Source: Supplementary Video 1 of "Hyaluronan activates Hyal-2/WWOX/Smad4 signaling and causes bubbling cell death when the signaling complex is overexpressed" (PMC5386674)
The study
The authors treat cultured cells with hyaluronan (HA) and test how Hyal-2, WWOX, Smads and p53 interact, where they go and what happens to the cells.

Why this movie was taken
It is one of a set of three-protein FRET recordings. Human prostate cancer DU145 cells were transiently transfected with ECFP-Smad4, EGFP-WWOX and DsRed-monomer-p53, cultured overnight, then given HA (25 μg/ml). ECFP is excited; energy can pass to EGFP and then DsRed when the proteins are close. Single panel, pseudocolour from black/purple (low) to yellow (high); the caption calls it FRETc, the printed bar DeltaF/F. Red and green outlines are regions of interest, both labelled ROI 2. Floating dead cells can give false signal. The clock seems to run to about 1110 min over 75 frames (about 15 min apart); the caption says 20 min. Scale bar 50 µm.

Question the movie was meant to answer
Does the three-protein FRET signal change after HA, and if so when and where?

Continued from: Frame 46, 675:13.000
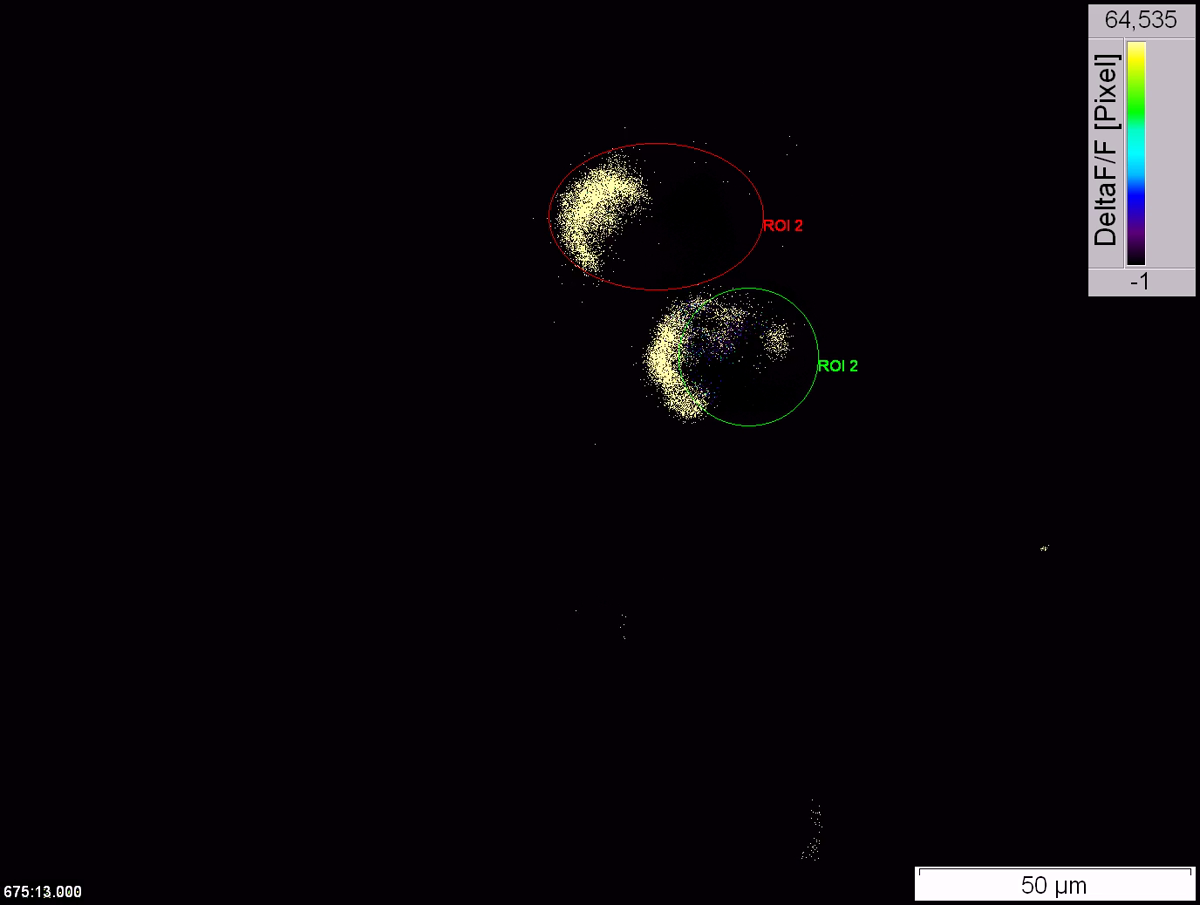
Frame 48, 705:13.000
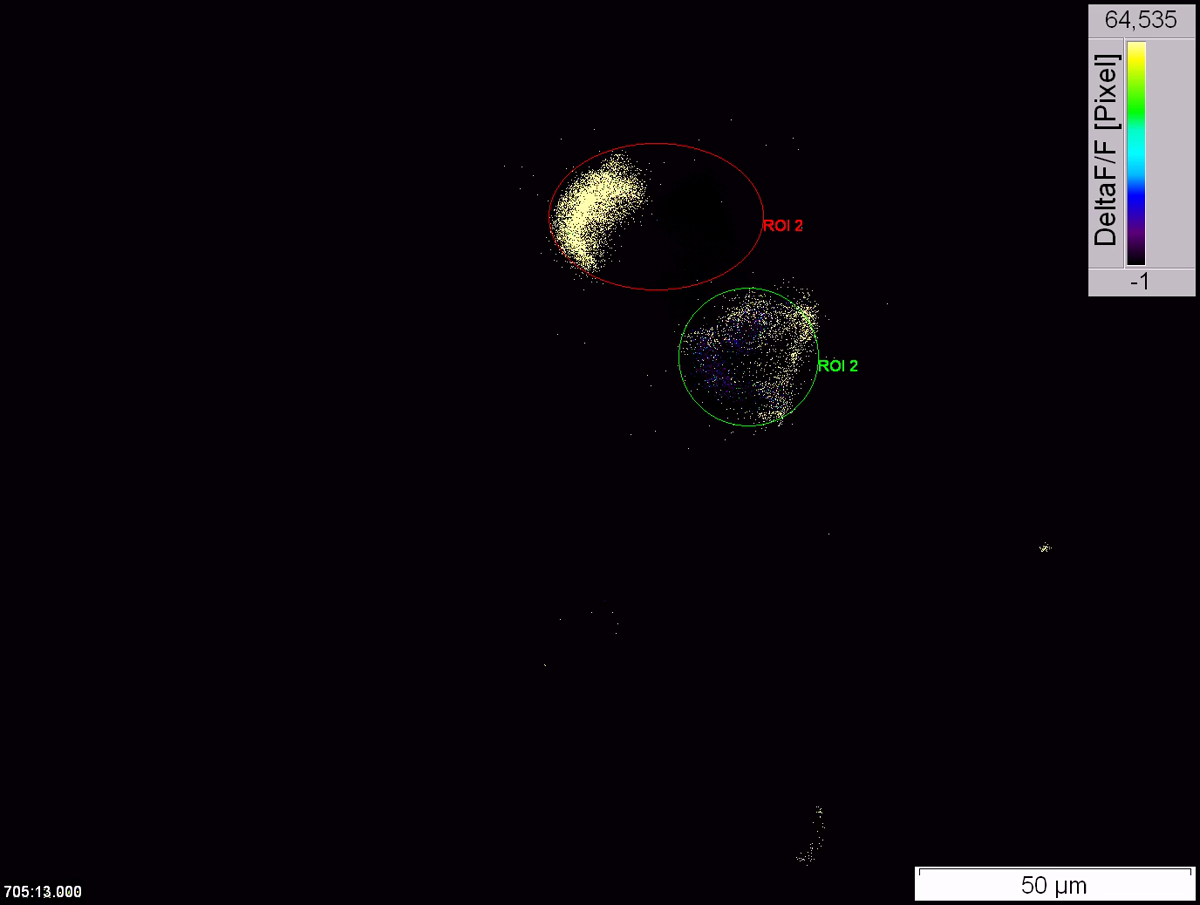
The round-region cell appears to slide back over its starting position in steps. The outer edge of its crescent withdraws from about 6 µm to 2 µm beyond the margin by 690 min while low values spread inside, and by 705 min the crescent is gone. Sparse signal then spans the original footprint and gathers weakly at the opposite margin. This stepwise sweep fits cell movement better than Smad4–WWOX–p53 complexes separating in place.

The small patch, if it is the same feature, drifts outward and merges with that margin, so my suggestion of a fixed low-baseline spot now looks doubtful.

Near-realignment offers a rough test of a true HA effect: little strong signal remains. Yet the display scale is so wide that a modest FRET gain could look dark.

The oval-region cell holds its crescent, slightly denser and at most about 1 µm farther out, so the neighbour's change is not field-wide.

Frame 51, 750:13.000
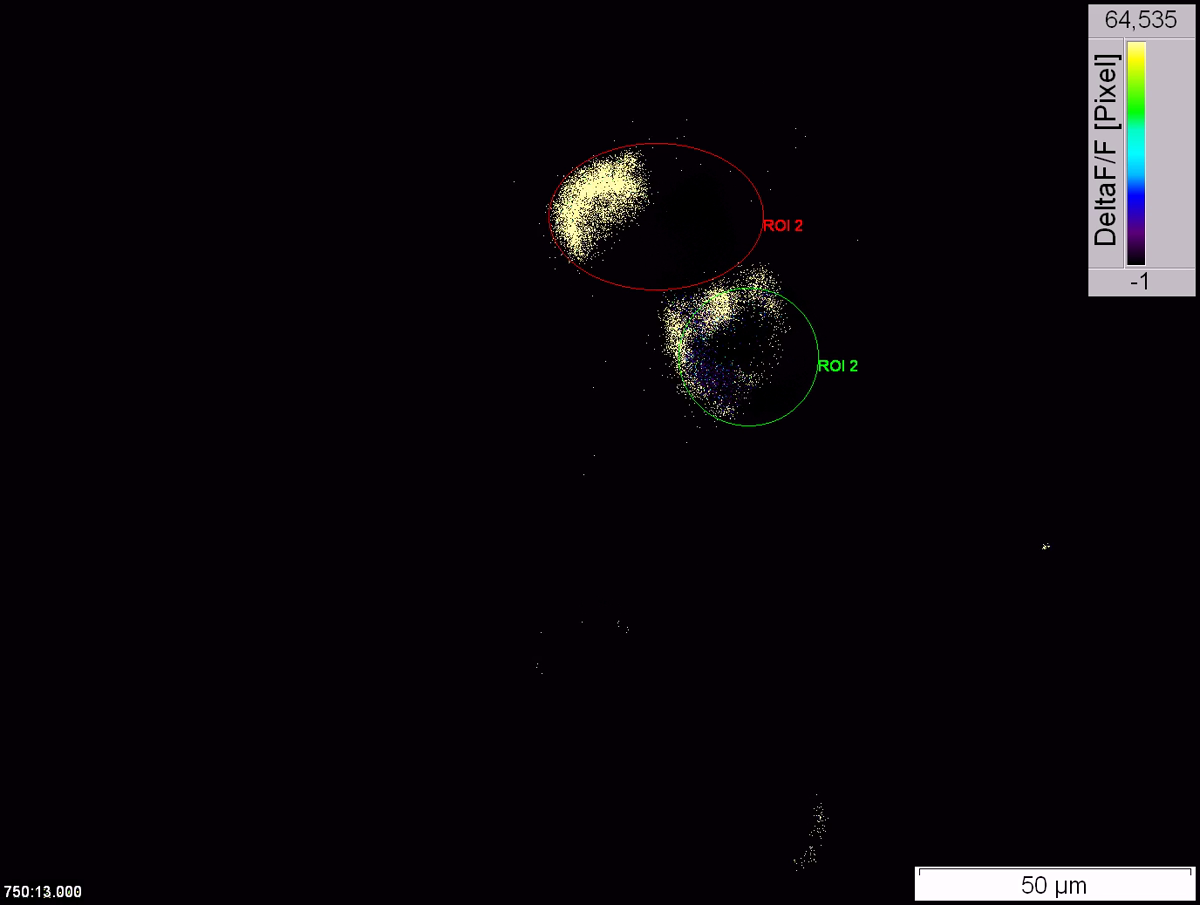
The round-region cell swings once more across its starting position, first away from the oval-region cell and then back toward it. By 720 min a dense cap forms at the margin facing away from that neighbour, and it widens by 735. Within the next 15 min it vanishes, and new patches light up just outside the flank and at the margin facing the neighbour. Low values lie behind each leading edge, as expected from displacement over a first-frame baseline, so coordinated Smad4–WWOX–p53 disassembly and reassembly is less likely.

From 735 min the signal forms an irregular ring around a dim centre. Both seem to shift several micrometres the same way, so the centre may be part of the cell, perhaps a nucleus with little three-protein signal. A high central baseline could also leave it dark, so nuclear exclusion is unproven.

The oval-region cell keeps its crescent, with only slight reshaping, which again rules out stage drift.

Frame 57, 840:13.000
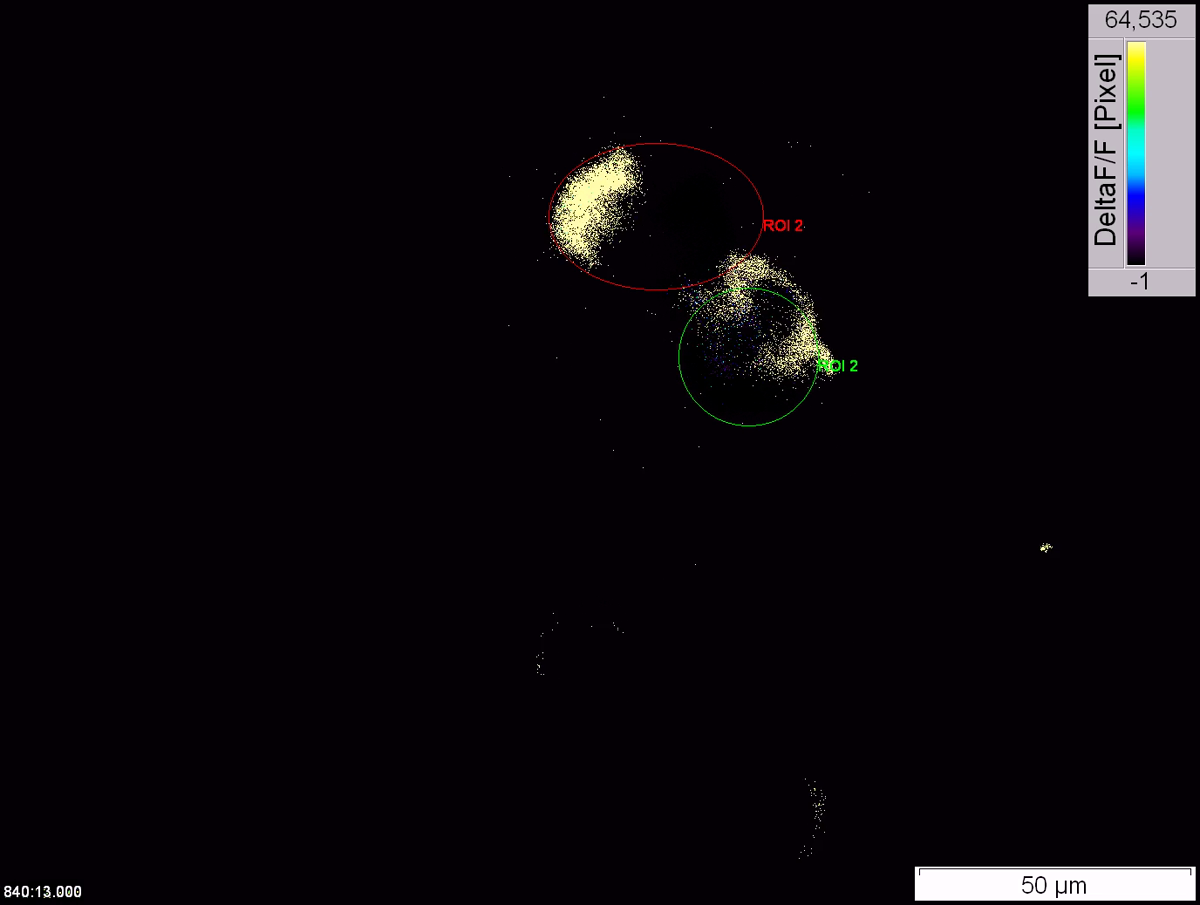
The round-region cell appears to change shape as it swings across its starting position, ending displaced toward the oval-region cell and the flank opposite its former band. A narrow crescent lines the old flank at 765 min. By 780 it is mostly gone, with patches at the neighbour-facing margin and inside the opposite flank. The old flank partly refills by 810–825, then empties by 840 as an arc and a dense opposite patch spread several micrometres beyond the starting outline. Simultaneous patches on different sides fit uneven protrusion better than one rigid shift.

A small separate spot appears between the cells at 795 min. In matched bright field it is a rounded body about 9 µm across, attached to the round-region cell where small blebs had clustered at 780 min; it contains granules and carries three-protein signal, unlike the larger clear blebs nearby. It may be a bleb that took in cytoplasm and did not retract, or a piece of the cell rounding off.

The arc at 840 encloses a dim area. Granular cell body fills that area in bright field and no nucleus stands out, so nuclear exclusion remains unproven.

The oval-region cell's crescent gradually fills into a denser band in place. This could reflect more Smad4–WWOX–p53 proximity, or cytoplasm thickening there.

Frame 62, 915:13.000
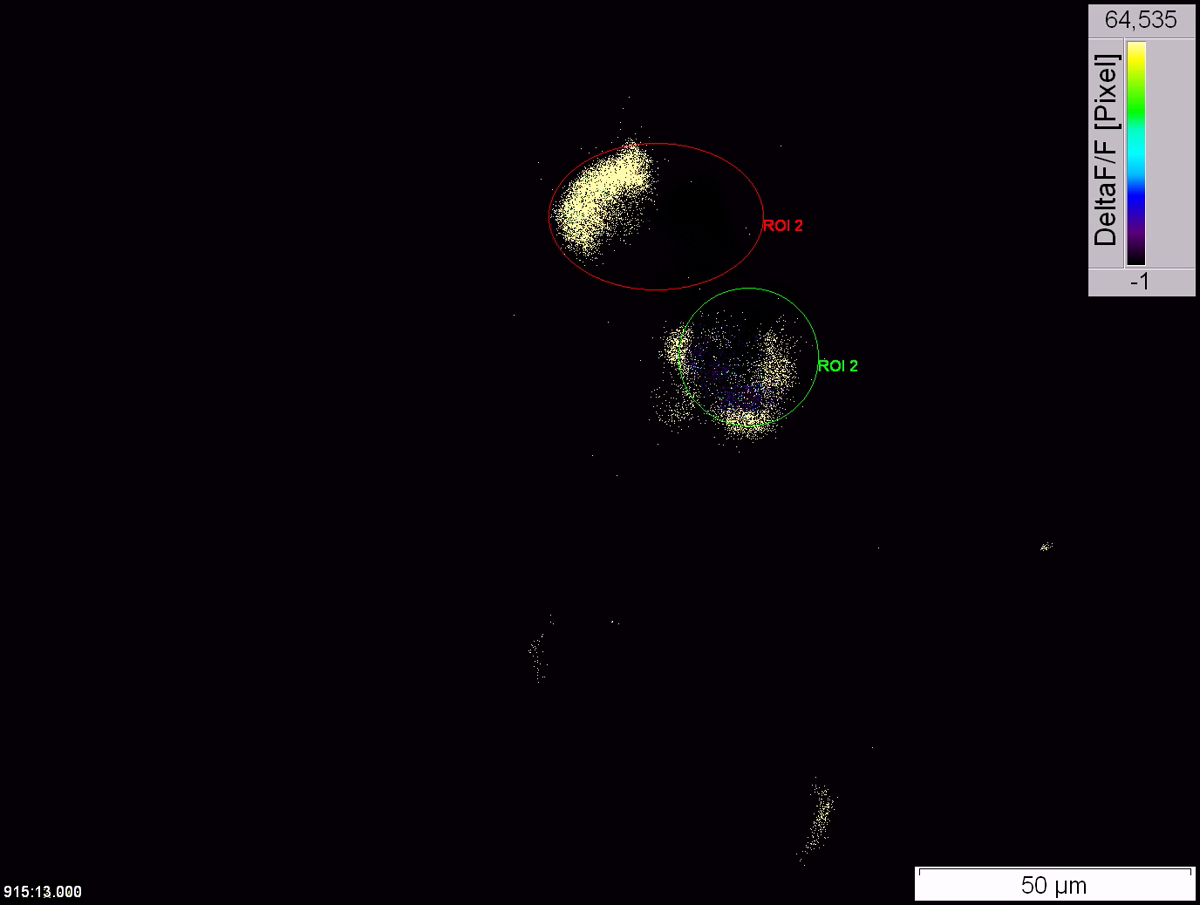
The round-region cell keeps swinging, and it ends displaced away from its neighbour and toward its former band flank. It settles nearly over its starting position at 855 min, pushes back toward the oval-region cell by 885, and recentres as a sparse ring at 900. By 915 new patches sit just outside the flank and the far margin. Over the same 15 min the patch on the opposite side slips about 4 µm inward, so new edges and an existing patch shift together, favouring one moving cell over separate Smad4–WWOX–p53 assembly sites. A pointed tip stays near one spot from 855 to 900 min, then goes; it may be an anchored protrusion that finally retracted.

The small rounded body attached to this cell also changes place. In matched bright field it sits beside the former band flank at 855 min and farther round, near the far margin, by 900. It accounts for the separate spot at 855 and the fainter outer patch at 915, so these are not new edges of the main cell.

The oval-region cell's band loosens slightly and shifts 1–2 µm along its arc, withdrawing from its outermost margin, so its earlier thickening was not the start of steady complex build-up. A distant patch strengthens meanwhile, so field-wide detection loss is unlikely.

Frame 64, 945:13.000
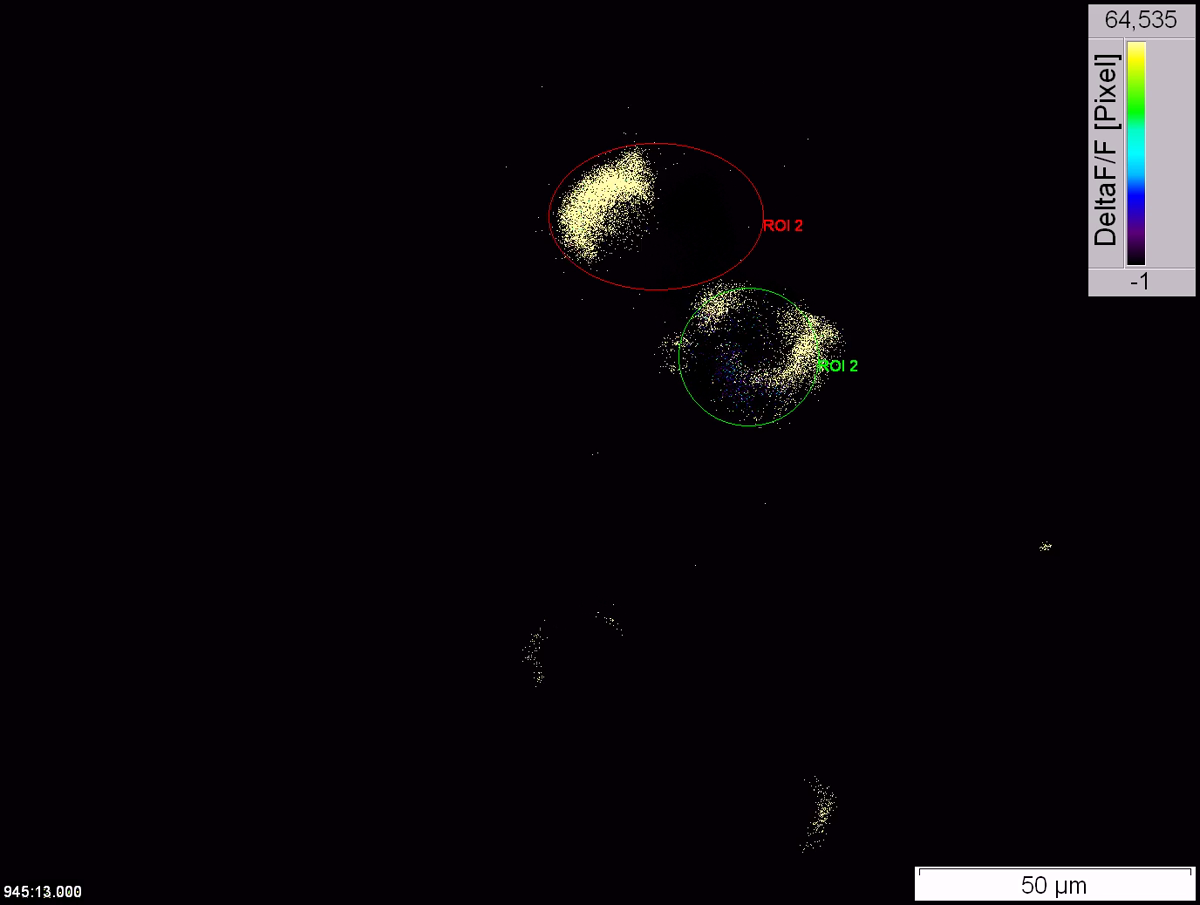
The round-region cell swings back toward the oval-region cell and the flank opposite its former band, nearly reversing its 915 min displacement. By 930 min its far-margin patch thins while signal spreads through the body. By 945 that patch is gone and new signal lines the neighbour-facing margin. What remains beside the former band flank is the attached rounded body, which matched bright field places exactly there. The patch on the opposite side moves outward about 2 µm, then roughly 4 µm more, and bulges past the starting outline. Loss behind and gain ahead fit one displaced cell, with the bulge suggesting uneven protrusion, rather than Smad4–WWOX–p53 complexes forming anew at each edge.

The layout resembles 840 min, so the cell probably rocks about a loose attachment rather than migrating away. Its arc again curls around a dim area; granular cell body fills it in bright field without a visible nuclear outline, so a high baseline could be what darkens it.

The oval-region cell keeps its band, withdrawing by at most about 1 µm, with no clear sign of further complex build-up.

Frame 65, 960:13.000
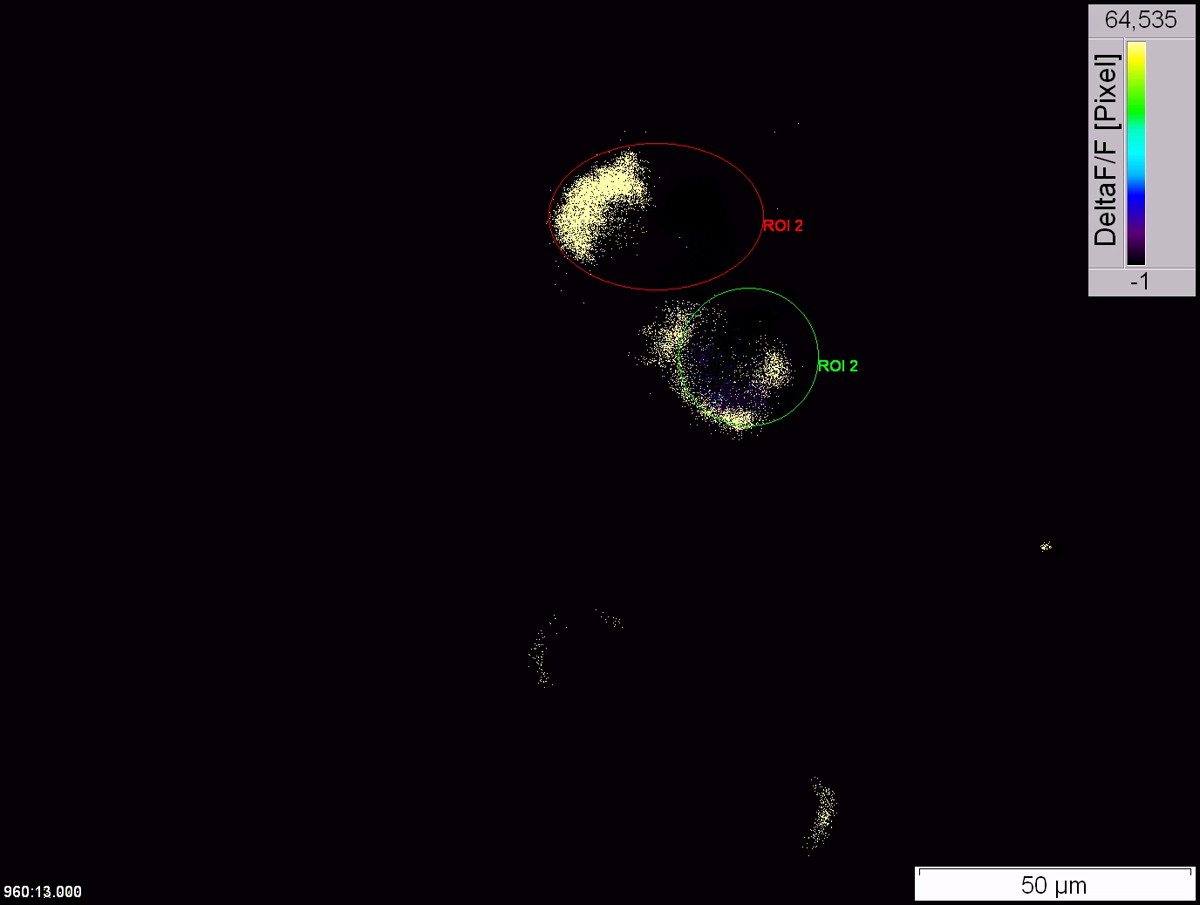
The round-region cell swings back again within 15 min, moving away from the oval-region cell and toward its former band flank. Its two main patches, one on the neighbour-facing side and one on the opposite flank, both shift roughly 8 µm in about the same direction, while a new rim with a dense spot appears along the far margin. Such shared movement is what a single cell body would produce as it rocks or is displaced; separate Smad4–WWOX–p53 sites would have to dissolve and reform in step. Low values again lie just behind the new rim, consistent with cytoplasm overlapping its original footprint.

The area enclosed by the earlier arc now contains scattered low values and no clear dark disc moves with the patches, so this interval does not strengthen my suggestion of a nucleus.

The oval-region cell's band advances about 1 µm outward and thins on its inner side, reversing its recent slight withdrawal, which suggests slow wobble rather than complex build-up.

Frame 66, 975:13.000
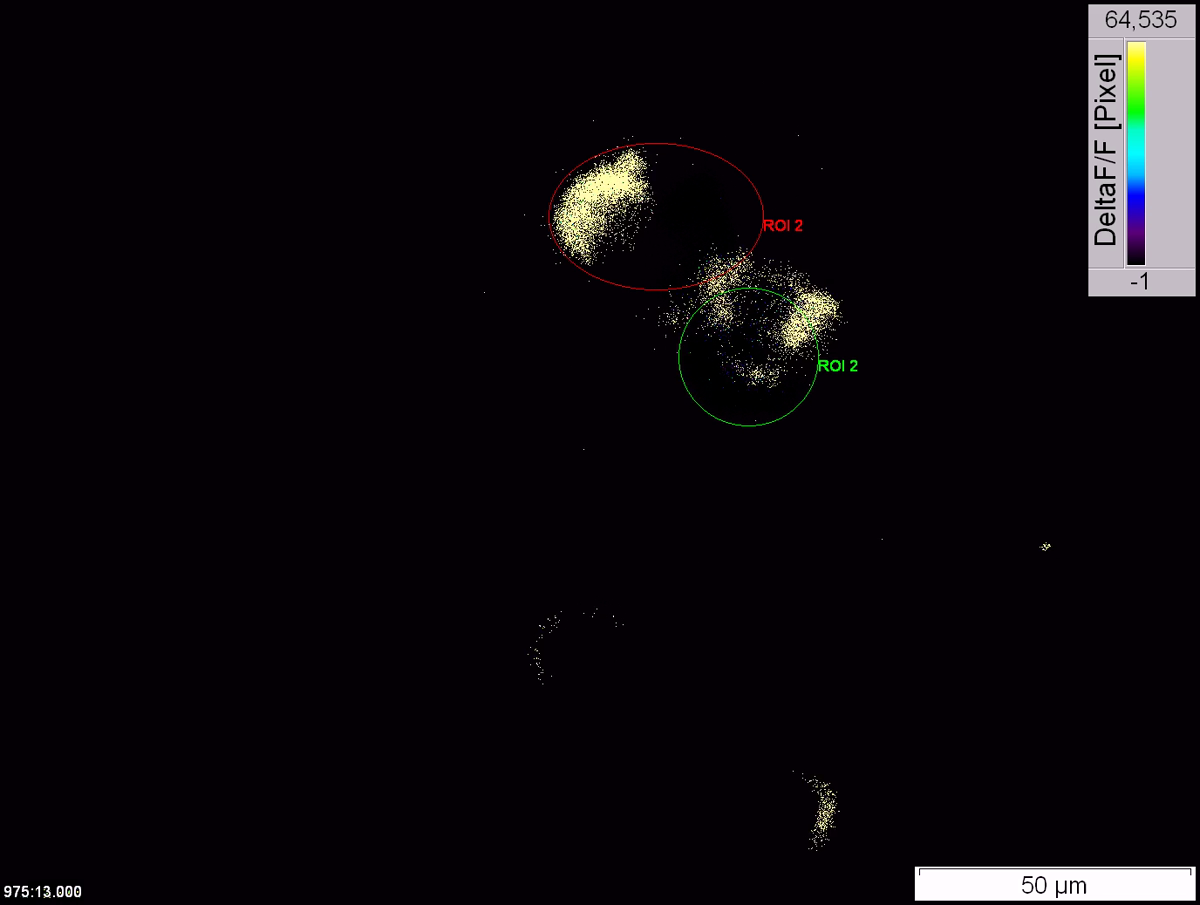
The round-region cell lurches toward the oval-region cell and the flank opposite its former band, reversing its 960 min displacement and overshooting. Its three main patches appear to move together: the far rim reappears about 9 µm inward as a weak arc, the opposite-flank patch slides roughly 11 µm across the margin, and the neighbour-facing patch moves about 15 µm. That is strong evidence for one displaced body, with the unequal distances suggesting some stretching or rotation. About 10 µm in 15 min is quick for a crawling carcinoma cell, so it may be rounded and loosely attached.

The opposite-flank patch stays bright both inside and outside the original footprint, so it probably marks thick cytoplasm or Smad4–WWOX–p53-rich material carried by the cell. Its growth outside the footprint still fits a low baseline there.

The cell's signal now overlaps the oval region, so an averaged trace from that region could rise without any change in its own cell, whose band holds nearly steady.

